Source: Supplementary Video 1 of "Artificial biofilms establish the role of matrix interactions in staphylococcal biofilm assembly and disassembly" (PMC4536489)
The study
The authors mix planktonic Staphylococcus epidermidis RP62A cells with chitosan, a polysaccharide standing in for the biofilm's own matrix polysaccharide, to make artificial biofilms. They vary cell density, chitosan concentration and pH, and compare cell arrangement and mechanics with natural biofilms by tracking individual cells under the microscope.

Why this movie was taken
It is the reference sample without chitosan, for comparison with the cell-chitosan mixtures. It shows planktonic S. epidermidis stained with Syto9 (green, a nucleic acid stain that marks the cells). Single panel, one two-dimensional confocal plane, 100x oil objective. The methods describe series of 150 images of 31 × 31 µm taken at 15 frames per second, about 10 s in all; the file has many repeated frames, so its playback speed may not be real time. No clock is printed. The cell density of this sample is not stated. Scale bar 5 µm.

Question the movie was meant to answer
How do individual cells behave over time when no chitosan is present, and do they change position?

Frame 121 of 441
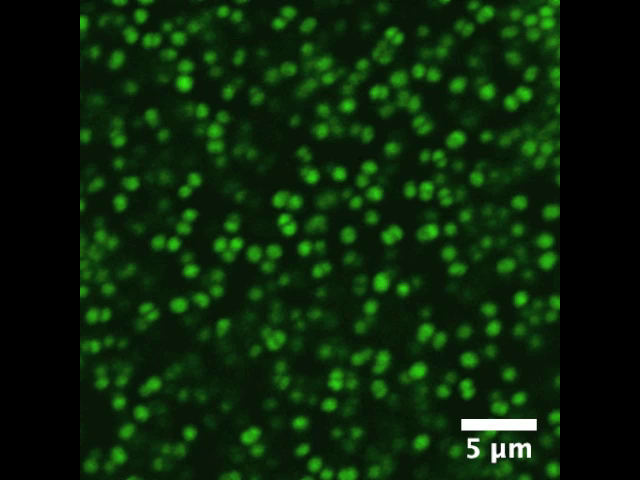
These cells are Staphylococcus epidermidis, spherical bacteria with no flagella, so a cell in suspension has no propulsion of its own. It can be jostled by thermal collisions with water, sink, or be carried by flow. In a natural biofilm, cells are held by a cationic, partly deacetylated N-acetylglucosamine polymer (PIA/PNAG), which strain RP62A is known to produce. Chitosan, another cationic glucosamine polymer, stands in for it in the study's mixtures. This sample lacks chitosan, so it tests whether cells keep their positions without that added network. For scale, a free 1 µm sphere in water should diffuse roughly 0.3–0.4 µm between images at 15 per second and several micrometres in 10 s; crowding or adhesion would reduce this.

At this moment the population is crowded but dispersed. Syto9 marks nucleic acid in cocci about 1 µm across, present as singles, many pairs and a few small clusters, separated by unstained gaps. Several pairs show a dark line between their halves, probably a division septum or daughters not yet separated. Fainter, blurred cells lie above or below the focal plane, so the suspension has depth. Any residual native matrix would be unstained, and one frame cannot show whether these cells are free or held.

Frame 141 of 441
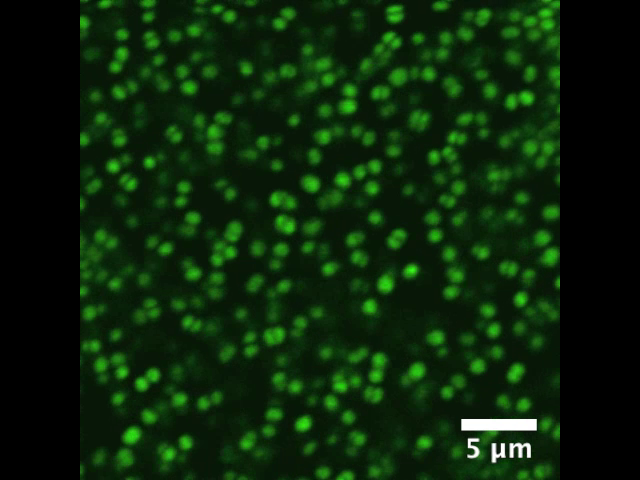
Without chitosan, many cocci change position within a fraction of a second, most likely by Brownian motion: neighbours shift by different amounts and in different directions, and their mean displacement is close to zero, which argues against flow or stage drift as the main cause. One bright coccus near the centre moves about 1.4 µm while the bright cell beside it shifts only a few tenths of a micrometre. The interval spans nine new images, roughly 0.6 s. A lone 1 µm sphere in water would move about 1 µm in that time, but mobile cells typically move only 0.4–0.5 µm, so that coccus made an unusually large step and the rest are slowed, probably by crowding, a nearby surface or being joined as pairs.

Joined pairs turn as units, their dark midline changing angle while the halves stay together, as expected if unseparated daughters are jostled as one body. Others move out of the optical section: a pair above and right of centre nearly vanishes late in the interval and its neighbour dims, probably by moving in depth.

Mobility is uneven, though. Several pairs and the crowded cells at the upper right stay nearly in place, perhaps adhering to glass or neighbours, or held by native matrix. Position alone cannot separate these.

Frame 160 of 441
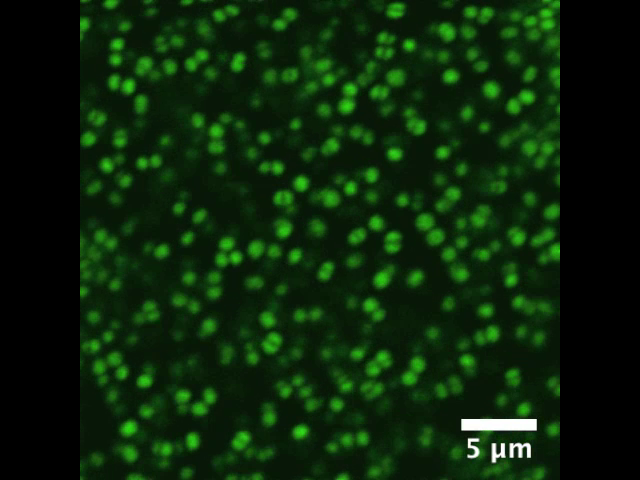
Without chitosan, the mobile cocci keep wandering. Over another interval of roughly 0.6 s, one coccus near the centre drifts about 1 µm past neighbours that barely move, about twice the typical mobile cell's 0.4–0.5 µm.

Rotation explains several changes that might be mistaken for growth. Just below centre, an apparently single coccus gains a partner, and near the top edge a blurred group resolves into four cells. A division cycle takes tens of minutes. The last split between finished daughters can take only milliseconds in S. aureus (PMC4999543), but it happens once per cycle, so existing daughters have more probably turned into the focal plane. The quartet would fit staphylococci's alternating perpendicular division planes, although two doublets could have met by chance. The very bright coccus near the centre keeps its brightness until late, then dims abruptly and looks elongated, more consistent with tilting or moving in depth than with gradual bleaching.

The crowded cells at the upper right and a cluster at the left edge again hold position. A typical mobile cell would have moved about 0.7 µm across both intervals, so these are probably restrained rather than momentarily still, by glass, neighbours or residual matrix.

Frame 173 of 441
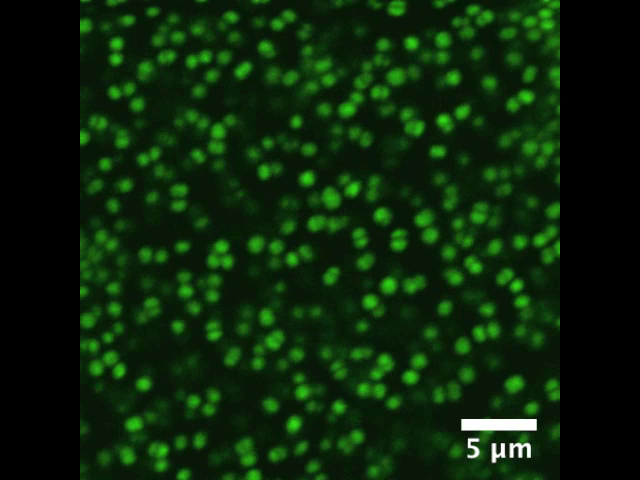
Thermal motion keeps exchanging cells between the optical section and the fluid above and below it. Over roughly 0.4 s, a bright coccus right of centre fades stepwise and disappears, and a doublet near the centre also fades almost completely, while a pair farther up and right comes into focus. Sinking of a 1 µm coccus should cover only hundredths of a micrometre in this time, so Brownian steps in depth are the likelier cause, and cells arriving as others leave argues against bleaching.

Joined cells still behave as units: one doublet near the centre swings by roughly 45° early on, then keeps about that orientation, whereas its close neighbour shifts slightly with its midline nearly unchanged. A trio left of centre moves about 0.5 µm together, suggesting its cells are attached. The upper-edge quartet no longer resolves as four, leaving its origin open.

The upper-right and left-edge groups remain in place, strengthening the case for local restraint.

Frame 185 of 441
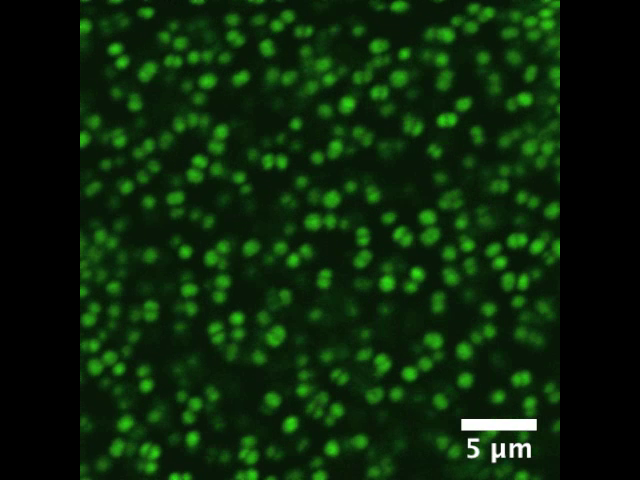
Rotational Brownian motion stands out here. A joined pair just below and left of centre tilts one way, then back, before ending nearly upright within roughly 0.4 s, and a doublet right of centre turns about 45°, mostly late. Such reversals fit random thermal torque better than flow steadily turning the cells; swings of tens of degrees are expected for freely suspended pairs this size.

Turning in depth also continues to reveal existing partners: a bright cell above and left of centre gains an equally bright neighbour, far too quickly for division. The trio left of centre stays together while one member dims, as if the attached group is tilting.

Exchange through the focal plane continues. Two bright cocci near the centre dim late and another below centre disappears, while the large bright cell between the first two barely changes, which argues against bleaching or a focus shift. The upper-right and left-edge groups still hold position, so restraint remains local.

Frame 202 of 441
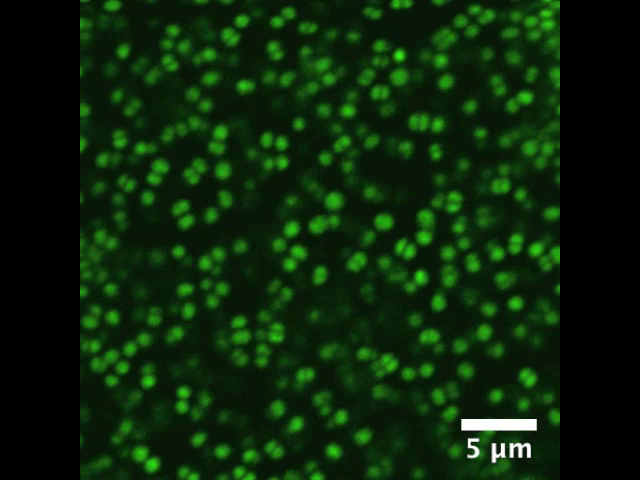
Some cocci are held against both drift and rotation, while others tumble freely. Near the top centre, a doublet keeps its position and midline angle throughout, and the cells just above it barely shift. Over roughly 0.5 s, a free doublet should turn by tens of degrees, so this one is probably stuck to glass or a neighbour, or bound by residual matrix. Restraint therefore extends beyond the upper-right and left-edge groups.

Elsewhere, an upright pair right of centre merges into one outline, separates again, then nearly merges once more, as expected if random torque tips it back and forth in depth. The attached trio left of centre shifts about 0.5 µm together.

Vertical exchange continues: a bright coccus below and right of centre fades progressively, while its neighbour dims and recovers, ruling out bleaching for the neighbour. Just right of centre, another coccus brightens and appears larger, probably because its middle has entered the optical section; growth would be much slower.

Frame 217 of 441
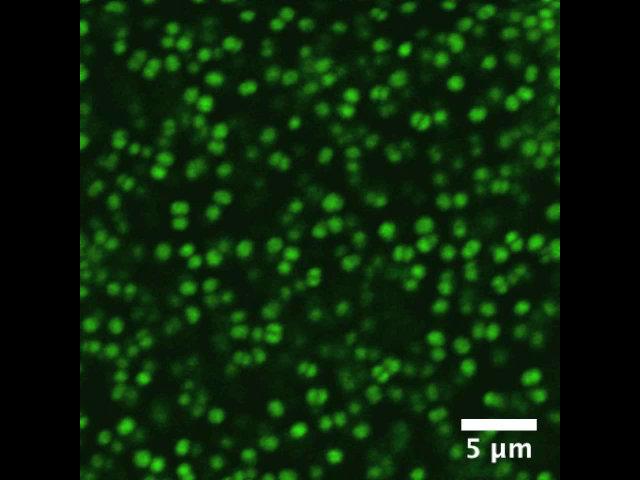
Position and orientation are partly uncoupled in some cells, which suggests more than one kind of restraint. Right of the top centre, a doublet wobbles by no more than about 0.3 µm around one place while its midline tilts, mostly late. It may pivot on a small contact, though 0.5 s is too short to exclude chance, since a typical mobile cell moves little farther than that. The top-centre doublet still holds both position and angle, as do the crowded upper-right cells and a trio lower along the right edge.

Free cocci keep diffusing: several bright cells shift 0.4–0.6 µm in differing directions, about the usual step for mobile cells here and roughly half that expected for a lone sphere in water.

Turning and vertical motion again alter apparent cell number. A coccus appears above a bright cell north of centre within about 0.1 s and stays, while a doublet below centre comes into focus. Right of centre, another doublet abruptly loses its midline late as the dim cell beside it brightens, probably tilting rather than fusing or dividing.

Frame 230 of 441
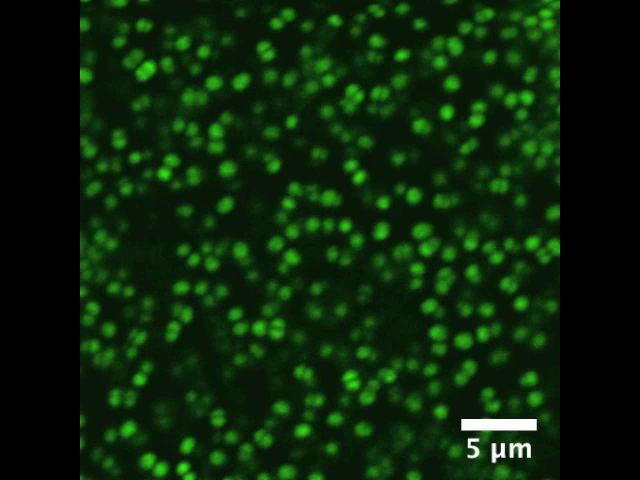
Attached cells travel through depth as single bodies here. Left of centre, an upright pair stays bright at first, then both halves dim together late, leaving only a faint cell there. Below centre, a doublet enters focus within about 0.1 s, stays and brightens while its midline turns toward level. At the in-plane mobility seen here, a mobile coccus should move about 0.3 µm in depth in this 0.4 s, probably enough to cross the edge of an optical section this thin. The top-centre doublet, upper-right group and right-edge trio keep position and focus, so the plane itself has not shifted.

Rotation and fading can combine: an upright pair just below and left of centre swings toward horizontal, then nearly disappears. Near the centre, three cocci in a row shift about 0.4 µm together as the third brightens, suggesting attachment, though chance alignment remains possible.

The doublet right of the top centre that seemed to pivot has now shifted about 0.4 µm and lost its midline late, weakening the fixed-contact interpretation.

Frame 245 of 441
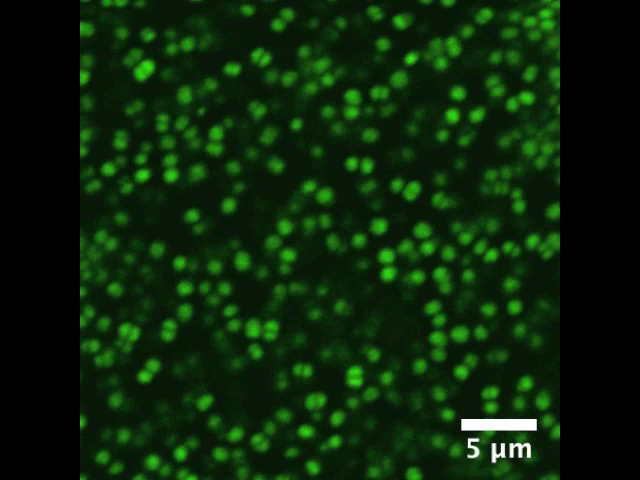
Thermal motion continues to separate cells that merely lie close together from those that are joined. In the row of three near the centre, the third coccus drifts away, its gap widening from about 1.1 to 1.4 µm within roughly 0.15 s and reaching 1.6 µm by 0.3 s as it fades, while the other two stay side by side. That weakens the earlier suggestion that all three were attached.

Joined cells keep their spacing as they turn. A pair north of centre swings from steeply diagonal to nearly level, about 50° in 0.5 s, and one partner dims midway before returning, as expected if the pair also tilts in depth. Just right of centre, two faint cocci brighten in sequence, lower then upper, ending about 1.2 µm apart; they probably tilt and rise as a pair. Their neighbouring doublet loses its lower half meanwhile, so these are local movements.

The top-centre doublet and the upper-right, left-edge and right-edge groups remain restrained.

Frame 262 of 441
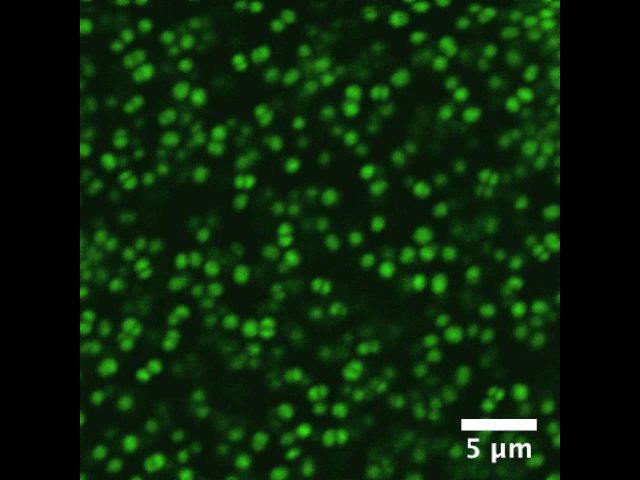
Brownian motion in depth and rotation act together on unseparated daughters. Just below centre, a barely visible cell brightens progressively over roughly 0.3 s of this 0.5 s interval and resolves into a doublet, whose midline then tilts and swings partly back. That reversal again fits random thermal torque. Just left of centre, an apparently single coccus reveals a partner, and the pair turns from diagonal to nearly upright, far too fast for division.

The two cocci just right of centre that I suggested had risen as a pair now look less securely joined: the upper one fades almost out while the lower stays bright, without the clear shortening of their gap that tilting of a joined pair should produce. They may simply have diffused separately.

Restraint remains local. The top-centre doublet and crowded upper-right cells hold, and another pair near the top edge, left of centre, keeps both position and angle, perhaps through adhesion or residual matrix.

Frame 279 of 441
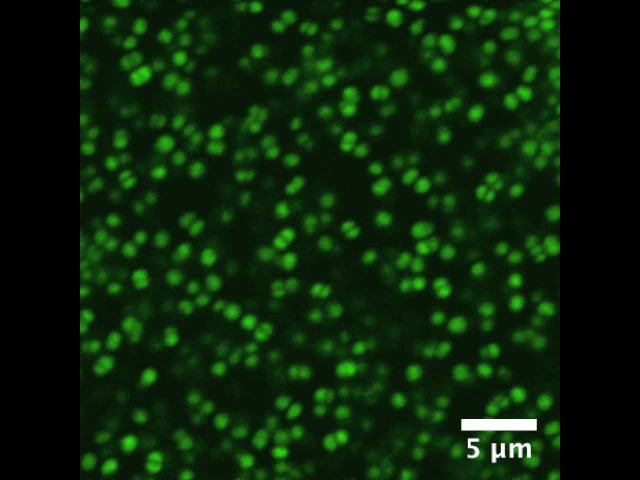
Cells that touch share their thermal jostling, and a single-plus-doublet trio left of centre shows it: over roughly 0.5 s, the line joining coccus and doublet swings about 35°, slowly at first and fastest late, while their spacing stays near 1.1–1.2 µm. The doublet's midline tilts too, so the three are probably attached, though chance proximity for this long is not excluded. Just above, the pair that had turned nearly upright keeps that angle, then tips back to diagonal late, another reversal expected of random torque.

Right of centre, a doublet with a dim pair below it resolves into four cells early and remains so. That would fit daughters from perpendicular divisions tilting into focus, although two doublets may simply lie together. Nearby, two apparent single cocci reveal midlines, again too fast for division.

The top-centre doublet and the pair near the top edge, left of centre, hold position and angle, as do the crowded upper-right cells, so restraint remains local and persistent.

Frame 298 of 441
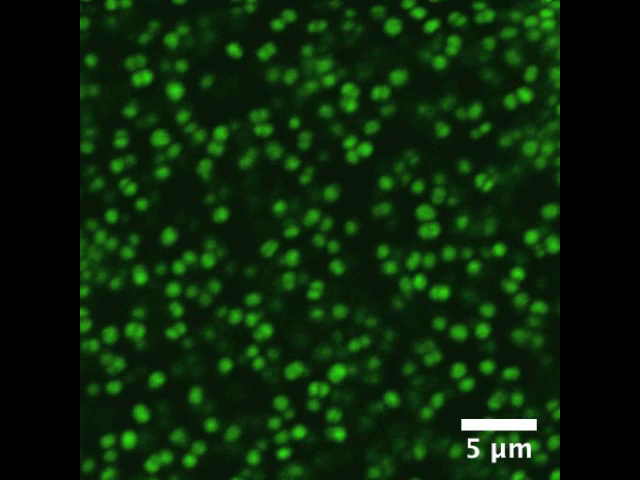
Attached cocci diffuse as one body here, carrying their neighbours with them. Right of centre, a large coccus and the doublet beneath it travel about 1.1 µm together over roughly 0.6 s. Their spacing stays near 1.1–1.2 µm, while the cell beside the doublet moves only about 0.1 µm. That excludes local flow as the obvious cause and suggests a joined three-cell cluster. The step is more than twice that of a typical mobile cell and would be rare for a body this large, but a few other cells move as far, so Brownian motion remains plausible.

Nearby, one doublet swings steadily from steep to level, and another near the centre turns from level to nearly upright, wavering partway.

Tilting in depth continues to hide partners. The quartet right of centre keeps its four cells until late, then resolves mainly as a doublet, and a doublet near the centre loses its midline midway and dims. A new coccus brightens within about 0.1 s, then dims again, probably crossing the focal plane.

The top-centre doublet, the pair near the top edge and the upper-right and left-edge groups remain held, so restraint is still local.

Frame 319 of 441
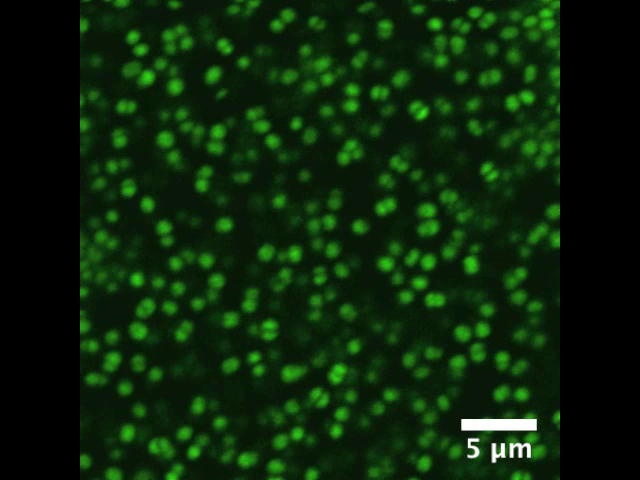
Attached cells keep together even while barely moving. The large coccus and doublet right of centre, probably the cluster that travelled 1.1 µm last time, now stay within about 0.2 µm of one place for roughly 0.7 s, their spacing still near 1.2 µm. That supports attachment between them. The pause may be chance, since random steps are sometimes small, or a brief contact with glass or another cell.

Motion through depth dominates nearby. The faint doublet to the cluster's left brightens over the second half of the interval with little sideways movement, as expected if it rises or sinks into focus. Farther right, one coccus drifts about 1 µm and then fades almost out. A bright body to its lower left, in view throughout, resolves into an upright doublet within about 0.1 s late in the interval, probably by turning. Another coccus below centre brightens for only about 0.3 s, probably crossing the optical section.

The top-centre doublet and the upper-right, left-edge and right-edge groups hold, so neither flow nor focus drift explains these changes.

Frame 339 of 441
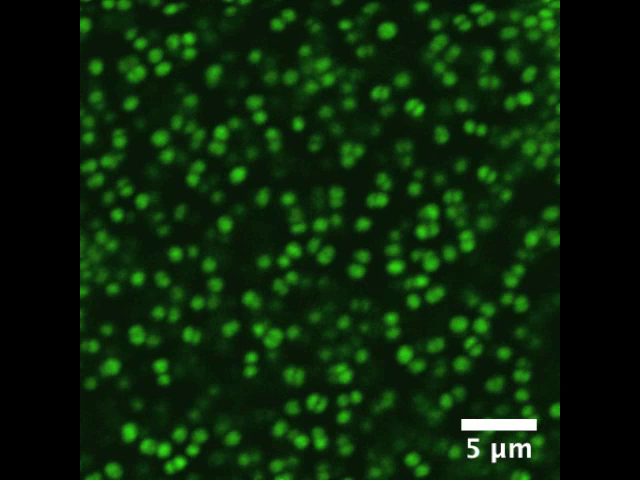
The cluster right of centre now looks restrained as well as joined. Its large coccus and doublet again stay within about 0.2 µm of one place over roughly 0.6 s, with spacing near 1.2–1.3 µm. Two quiet intervals in a row make a chance pause less likely, so after its earlier 1.1 µm step the cluster may have caught on glass or another cell.

Free cells still move through depth. Below and right of centre, two dim cocci brighten together during the first half and shift about 0.5 µm over the interval with a steady 1.2 µm gap, suggesting a joined pair. Above them, a faint upright pair enters focus within about 0.1 s and stays.

Tilting again changes how many cells are visible: below centre, a coccus with a dim partner becomes an even doublet almost in place, while near the top edge, right of centre, a doublet loses its midline late, probably turning end-on.

The top-centre, upper-right and left-edge cells hold, so restraint remains local.

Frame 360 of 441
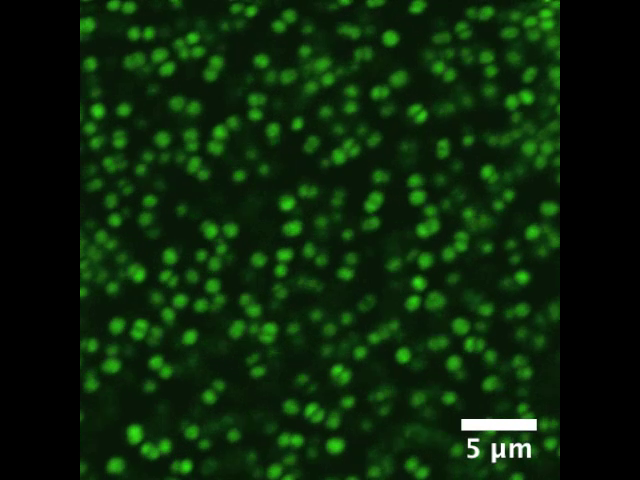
Motion in depth can make unattached cocci look like a chain. Below and right of centre, an upright pair keeps its angle throughout this roughly 0.7 s interval, but its lower daughter dims steadily until it is almost lost, probably as the pair tilts or sinks. Meanwhile a faint third cell brightens in the gap of about 1.7 µm between the upper daughter and a bright coccus to the left, while that gap itself hardly changes. The three end in a diagonal row spaced about 0.7–1.0 µm apart. Those gaps are near or below a cell diameter, so the cells probably overlap at different depths, and adhesion cannot be inferred.

Just above and right of centre, another doublet turns from level to steep while shifting only about 0.3 µm. Below centre, a doublet loses its midline midway, then fades, probably tilting before leaving focus.

The cluster right of centre stays put for a third interval, supporting restraint, but its coccus dims while the doublet stays bright. That suggests tilting or a looser attachment than I inferred.

The top-centre doublet and the upper-right, left-edge and right-edge groups still hold.

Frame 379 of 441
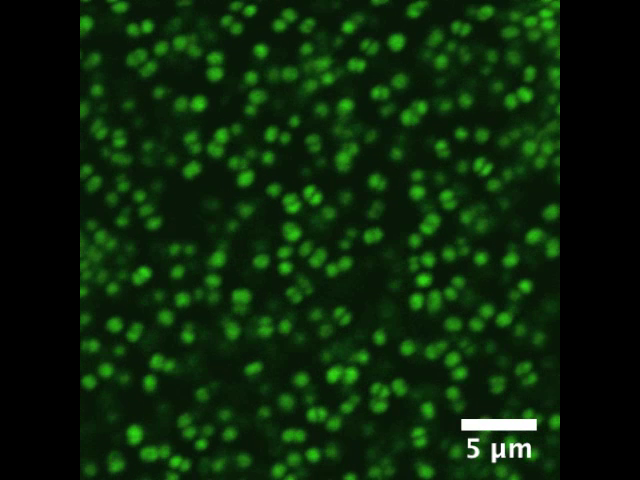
The row of three cocci that looked like a chain below and right of centre comes apart, as expected if diffusion had only overlapped them at different depths. Within roughly 0.4 s of this 0.6 s interval its cells spread and the two outer ones fade, while a coccus from the middle stays in focus and is bright at the end, so that contact did not bind them.

The truly joined cells behave differently. Just below and right of centre, a pair first straightens to upright, then swings about 60° toward level in the last 0.3 s, with its halves staying near 1.0 µm apart. Farther right, a bright coccus opens into a level doublet and closes again to one bright outline while its two neighbours hardly move, a reversible tilt in depth rather than division.

One doublet right of centre fades abruptly late, while the doublet beneath it stays bright, so it probably left focus by itself.

The top-centre doublet, nearby top-edge pair, and upper-right and left-edge groups remain held. Restraint has therefore persisted in particular cells amid continuing rearrangement.

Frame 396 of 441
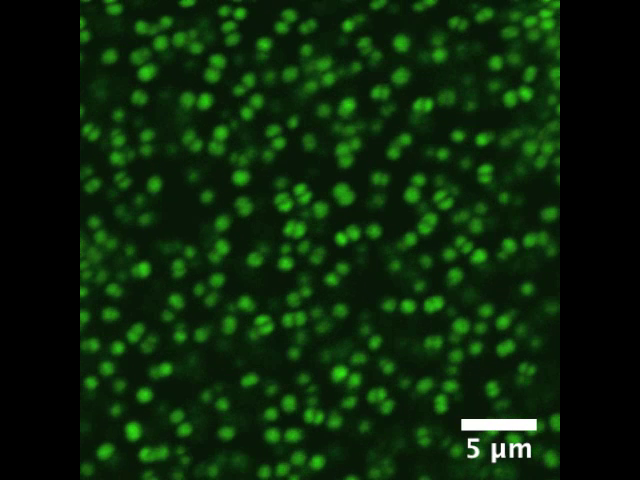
Diffusion in depth is rebuilding the visible neighbourhoods while joined daughters tumble. Just right of centre, a faint pair brightens over the last 0.2 s of this roughly 0.5 s interval and turns by about 30° with little sideways movement. The doublet beside it loses its midline early and then looks like one coccus, probably tilted end-on. Together they form another apparent row of three that needs no adhesion, much like the one that came apart earlier.

Below and left of centre, a coccus reveals its partner, faint at first and clear by late in the interval, and the pair turns from diagonal to nearly level. It shifts about 0.5 µm while the bright doublet beside it barely moves, and their spacing changes only slightly, so this interval does not show whether those two bodies are attached.

Right of centre, one bright coccus fades progressively while another, below and to its left, emerges. Opposite changes so close together again argue against bleaching or a focus shift.

The doublets near the top centre and the upper-right, left-edge and right-edge groups stay put, so restraint remains local.

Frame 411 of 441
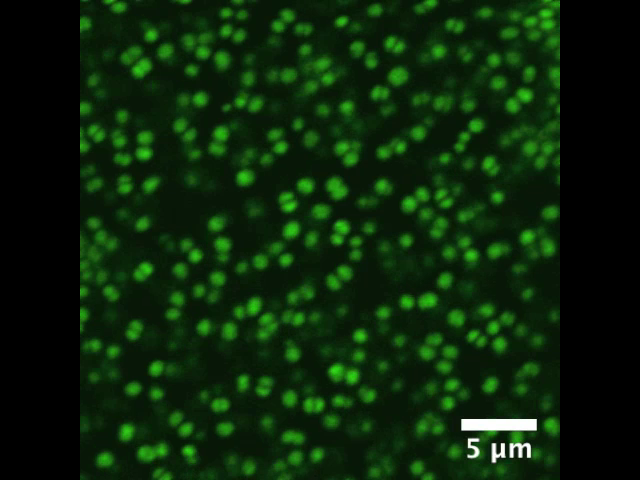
The row of three just right of centre breaks up, as expected if diffusion rather than adhesion had aligned it. Over roughly 0.5 s, its third coccus dims, recovering only partly, while its distance from the nearer daughter of the adjacent pair widens from about 1.4 to 2.0 µm. The pair itself swings from a shallow diagonal to nearly upright, mostly late, yet its halves stay about 0.9 µm apart, so these two are probably unseparated daughters.

Farther up and right, an apparent single coccus reveals a partner about midway, and the pair then swings through about 60° with its spacing steady near 0.8 µm. A bright coccus moves about 1 µm into line with them, making another row of three that is probably just as temporary. Near the top edge, right of centre, another coccus shows a midline late, too fast for division.

The top-centre doublet and the upper-right, left-edge and right-edge groups keep their positions, so free and restrained cells still coexist without chitosan.

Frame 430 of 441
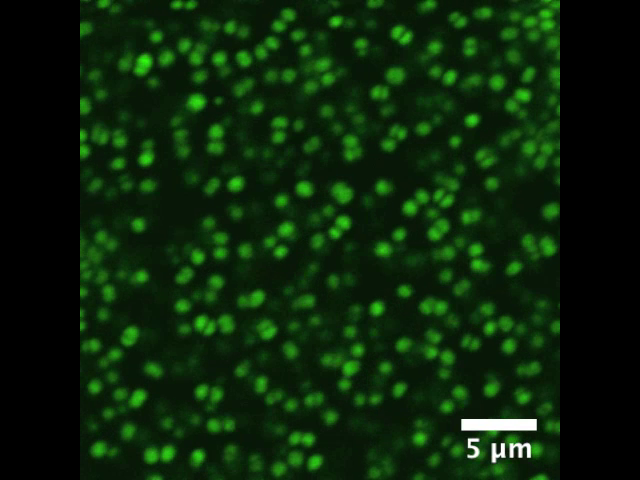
Brownian motion has undone the row of three up and right of centre, as expected if its alignment was chance. Over roughly 0.6 s, the bright coccus separates from the pair, with its gap widening from about 1.0 to 1.8 µm. The pair itself now shows a single outline, probably because it has turned nearly end-on.

Joined daughters still tumble as units. Near the centre, one pair turns from nearly upright to diagonal, and its lower half dims midway before recovering, a reversible tilt in depth. The upright pair just below it stays close to upright, its lower half flickering, until both halves fade together late, as expected of one body leaving focus. Below centre, a bright coccus dims abruptly midway as its neighbour brightens, which bleaching cannot explain; whether those two are attached is unclear.

The top-centre doublet, nearby top-edge pair, and upper-right, left-edge and right-edge groups still hold. Without chitosan, many cells are therefore free to change position, although restraint persists in particular cells.

